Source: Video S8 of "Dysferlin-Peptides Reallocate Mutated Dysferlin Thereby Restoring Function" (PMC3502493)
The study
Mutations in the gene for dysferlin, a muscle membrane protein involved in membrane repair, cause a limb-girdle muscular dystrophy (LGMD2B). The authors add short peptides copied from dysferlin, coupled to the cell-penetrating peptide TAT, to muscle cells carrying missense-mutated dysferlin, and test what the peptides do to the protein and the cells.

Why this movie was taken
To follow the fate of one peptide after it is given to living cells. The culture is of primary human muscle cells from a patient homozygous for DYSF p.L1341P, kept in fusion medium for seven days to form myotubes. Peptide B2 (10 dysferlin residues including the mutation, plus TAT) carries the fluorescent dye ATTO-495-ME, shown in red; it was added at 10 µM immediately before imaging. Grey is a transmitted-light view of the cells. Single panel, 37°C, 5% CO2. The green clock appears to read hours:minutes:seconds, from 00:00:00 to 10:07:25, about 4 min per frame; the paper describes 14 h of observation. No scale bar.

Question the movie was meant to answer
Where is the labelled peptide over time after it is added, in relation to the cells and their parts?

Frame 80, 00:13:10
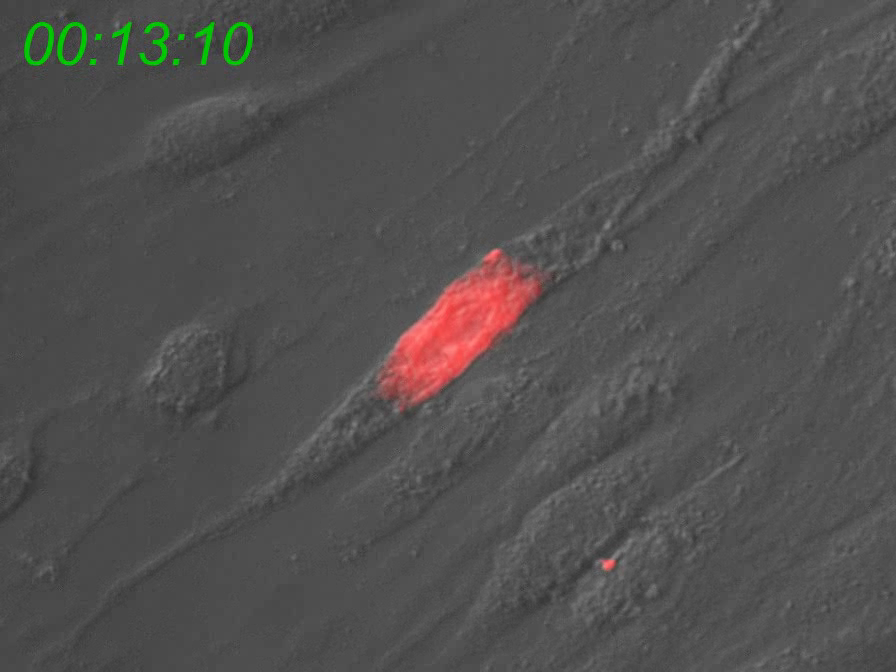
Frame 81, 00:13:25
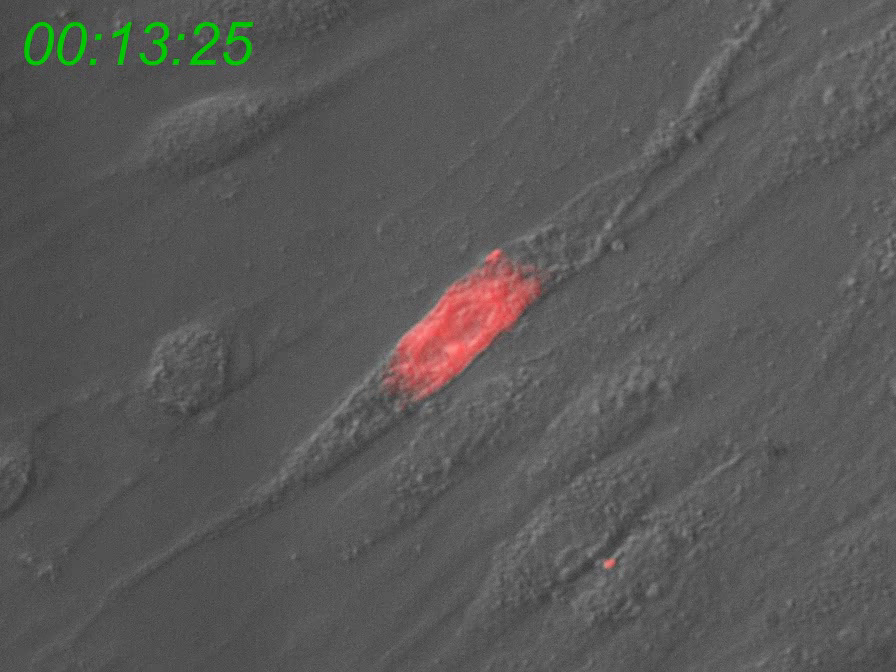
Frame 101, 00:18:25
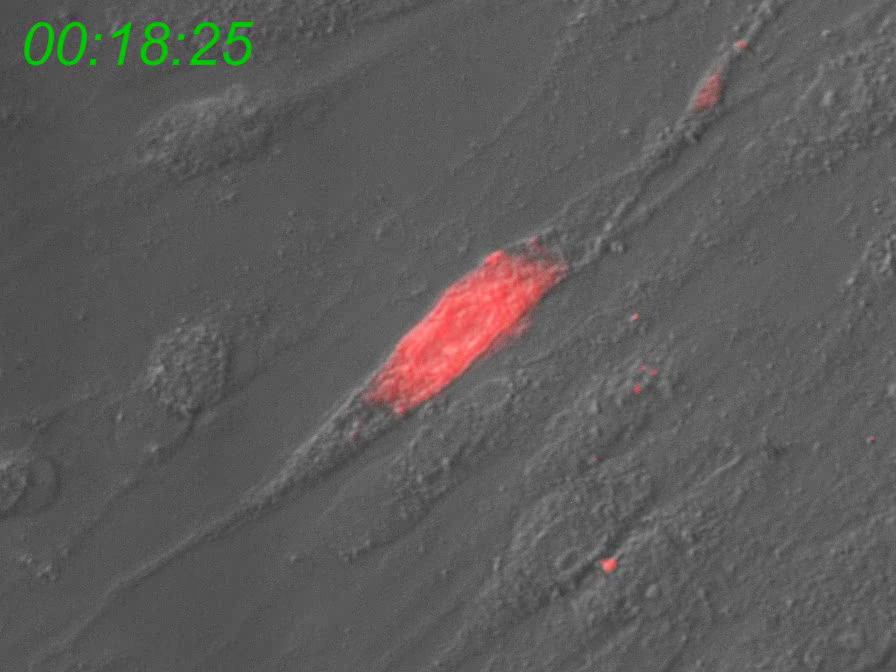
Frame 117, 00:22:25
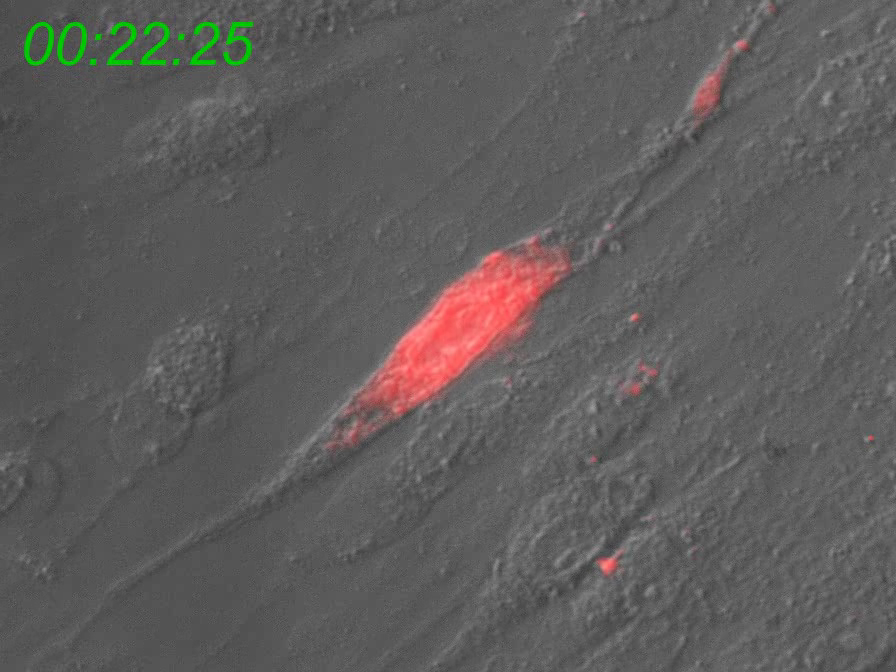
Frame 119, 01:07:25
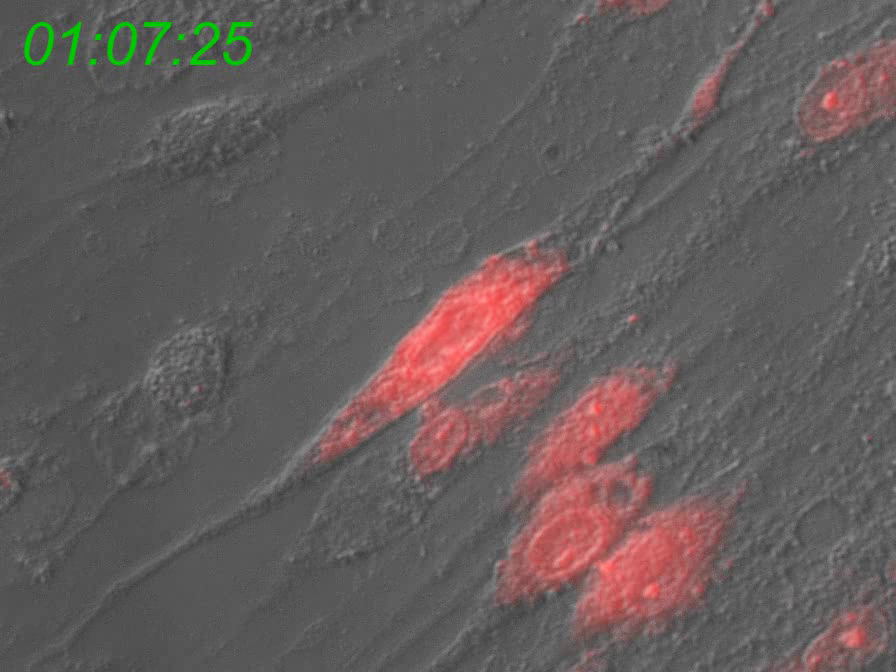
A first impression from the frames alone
Most cells look injured long before B2 becomes visible in them. Seen: these cells coarsen from about 11:00-14:00, nuclei become distinct and rounded outlines grow beside several, yet up to 22:25 they show at most tiny spots. Strong label is present in some by 52:25 and in others only after 01:07:25. The granular cell needed about one minute. Inference: either the change starts as ion and water imbalance, with holes too small for a peptide of about 3 kDa, and enlarges later, or B2 leaks in early but is below threshold. The variable delay may reflect how far each cell can still reseal without working dysferlin.

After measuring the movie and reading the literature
Cells look damaged long before peptide fills them
In seven of nine measured neighbouring muscle cells in this one movie, the cell turned coarse about 10 to 15 minutes after the fluorescent peptide was added, and peptide filled it visibly only tens of minutes later, but why it was delayed cannot be told from this movie.

The tests that would explain this finding are missing: no viability dye, size series, dark field, dye-free peptide or normal cell accompanies the movie, and the interval from 22 to 52 min is unrecorded. What follows is an order of events in one field.

The paper uses the movie to say that peptide B2 enters patient muscle cells and settles in the endoplasmic reticulum. The first cell to fill coarsens at about 6 min and shows red near its nucleus at about 7.3 min. Nine neighbours were measured. Seven coarsen inside imaging blocks, leaving baseline at 10.3-11.5 min, while background never does. An eighth drifts upward throughout, and the ninth, at the left edge, does not coarsen until the third block. Pale granule-free blebs grow beside the rounded, left-edge and spindle cells before any label.

At 22:25 the rounded, spindle and upper-right cells have no detectable red and most others only specks; the right neighbour has spots over about a tenth of its area. Label is then present in the flanking and upper-right cells at 52 min. The lower-right cell follows at 52-67, the rounded cell at 67-97 and the spindle cell at 97-112 min, depending on threshold. So the observation holds for seven of nine.

Several results urge caution. The overlay is cut to exactly zero over background, so weak early entry is invisible, and the lag shortens at lower thresholds. The departures are close together, and even the already coarse granular cell steps at 10.7 min, so a shared optical change may contribute. Nuclear clarity partly reflects refocusing at frame 81. The order of coarsening does not predict the order of labelling (rho 0.33, p 0.46). One coarse area never labelled, though it looks like part of a neighbour.

I therefore cannot tell whether ions leaked before peptide, or peptide leaked early unseen. The idea that missing dysferlin sets the delay is untested. The likeliest cause is ordinary: TMR-TAT with light makes cells bleb and take up SYTOX, even from outside, and swelling before large-molecule entry is known in pyroptosis and ferroptosis. Dark toxicity remains possible.

The passages read do not mention injury, although Fig 5 shows coarse texture and pale outlines. What is left as new is the cell-to-cell lag. The practical point is that red label here may mark injured cells, so this movie alone does not show delivery into healthy myotubes.

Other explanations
1. Peptide leaks in at coarsening but stays below display threshold (0.35). For: hard-zero background; rounded-cell onset moves from 67 to 97 min with threshold. Against: rounded, spindle and topR have no pixel fraction above even R-G 2 at 22:25, and final brightness is similar (53-73 in the seven cells).
2. Dark toxicity of 10 uM peptide, medium change or chamber stress, without light (0.3). For: all cells share it. Against: nothing; no unilluminated field exists.
3. Resealing without dysferlin sets the lag (0.1). For: patient cells lack normal dysferlin. Against: no comparison cell; the imaging interval lengthens up to sixtyfold after 22:25.
4. Focus or optics explain the coarsening (0.07 as whole account). For: steps at 81 and 118; near-simultaneous departure; leftEdge did not coarsen in block 2. Against: unequal within-block rises with nearly flat background, and growing blebs.
5. Healthy uptake to the ER, as the paper reads it (0.05 for the later cells). For: calnexin overlap in Fig 5D. Against: altered morphology came first; overlap at the end would also arise if the peptide binds internal membranes of leaky cells.

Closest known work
Nearest: PMC3056768 (passages opened): TMR-TAT plus light causes blebbing, SYTOX Blue entry and death, also with peptide outside cells; unlabelled TAT with light does not. Same: TAT-dye, blebs, permeabilisation. Different: HeLa and red cells, TMR, seconds after strong light. Left as new: only the order and cell-to-cell lag between coarsening and entry of the labelled peptide itself, in one field of patient muscle cells.
PMC8167089 (passages opened): calcium rise and rounding precede PI entry in ferroptosis; nanopores and ESCRT-III repair affect timing. Different trigger and cells.
PMC6294780 (passages opened): restrictive pores and swelling before rupture in pyroptosis. Different trigger and cells.
PMC4639325, PMC3274833, PMC4896263 (not opened; search results only): repair and hemichannel defects in dysferlin-deficient cells.

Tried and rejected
Hand-placed boxes missed several cells and were replaced by masks from late red area. nbrL was measured but not counted because it drifts from the start; leftEdge was measured and counted as failing. A coarse area below the granular cell never became red up to 10 h; in the crops it looks like an extension or bleb of nbrL, so it was not counted as a cell, but if it is one it is a coarse cell that never labelled. Label order against distance from the deposit: rho 0.63, p 0.13, n 7, no conclusion. An earlier single-threshold lag of 71-86 min for the rounded cell was widened to 41-86. S3, S6, S7 rejected as controls.

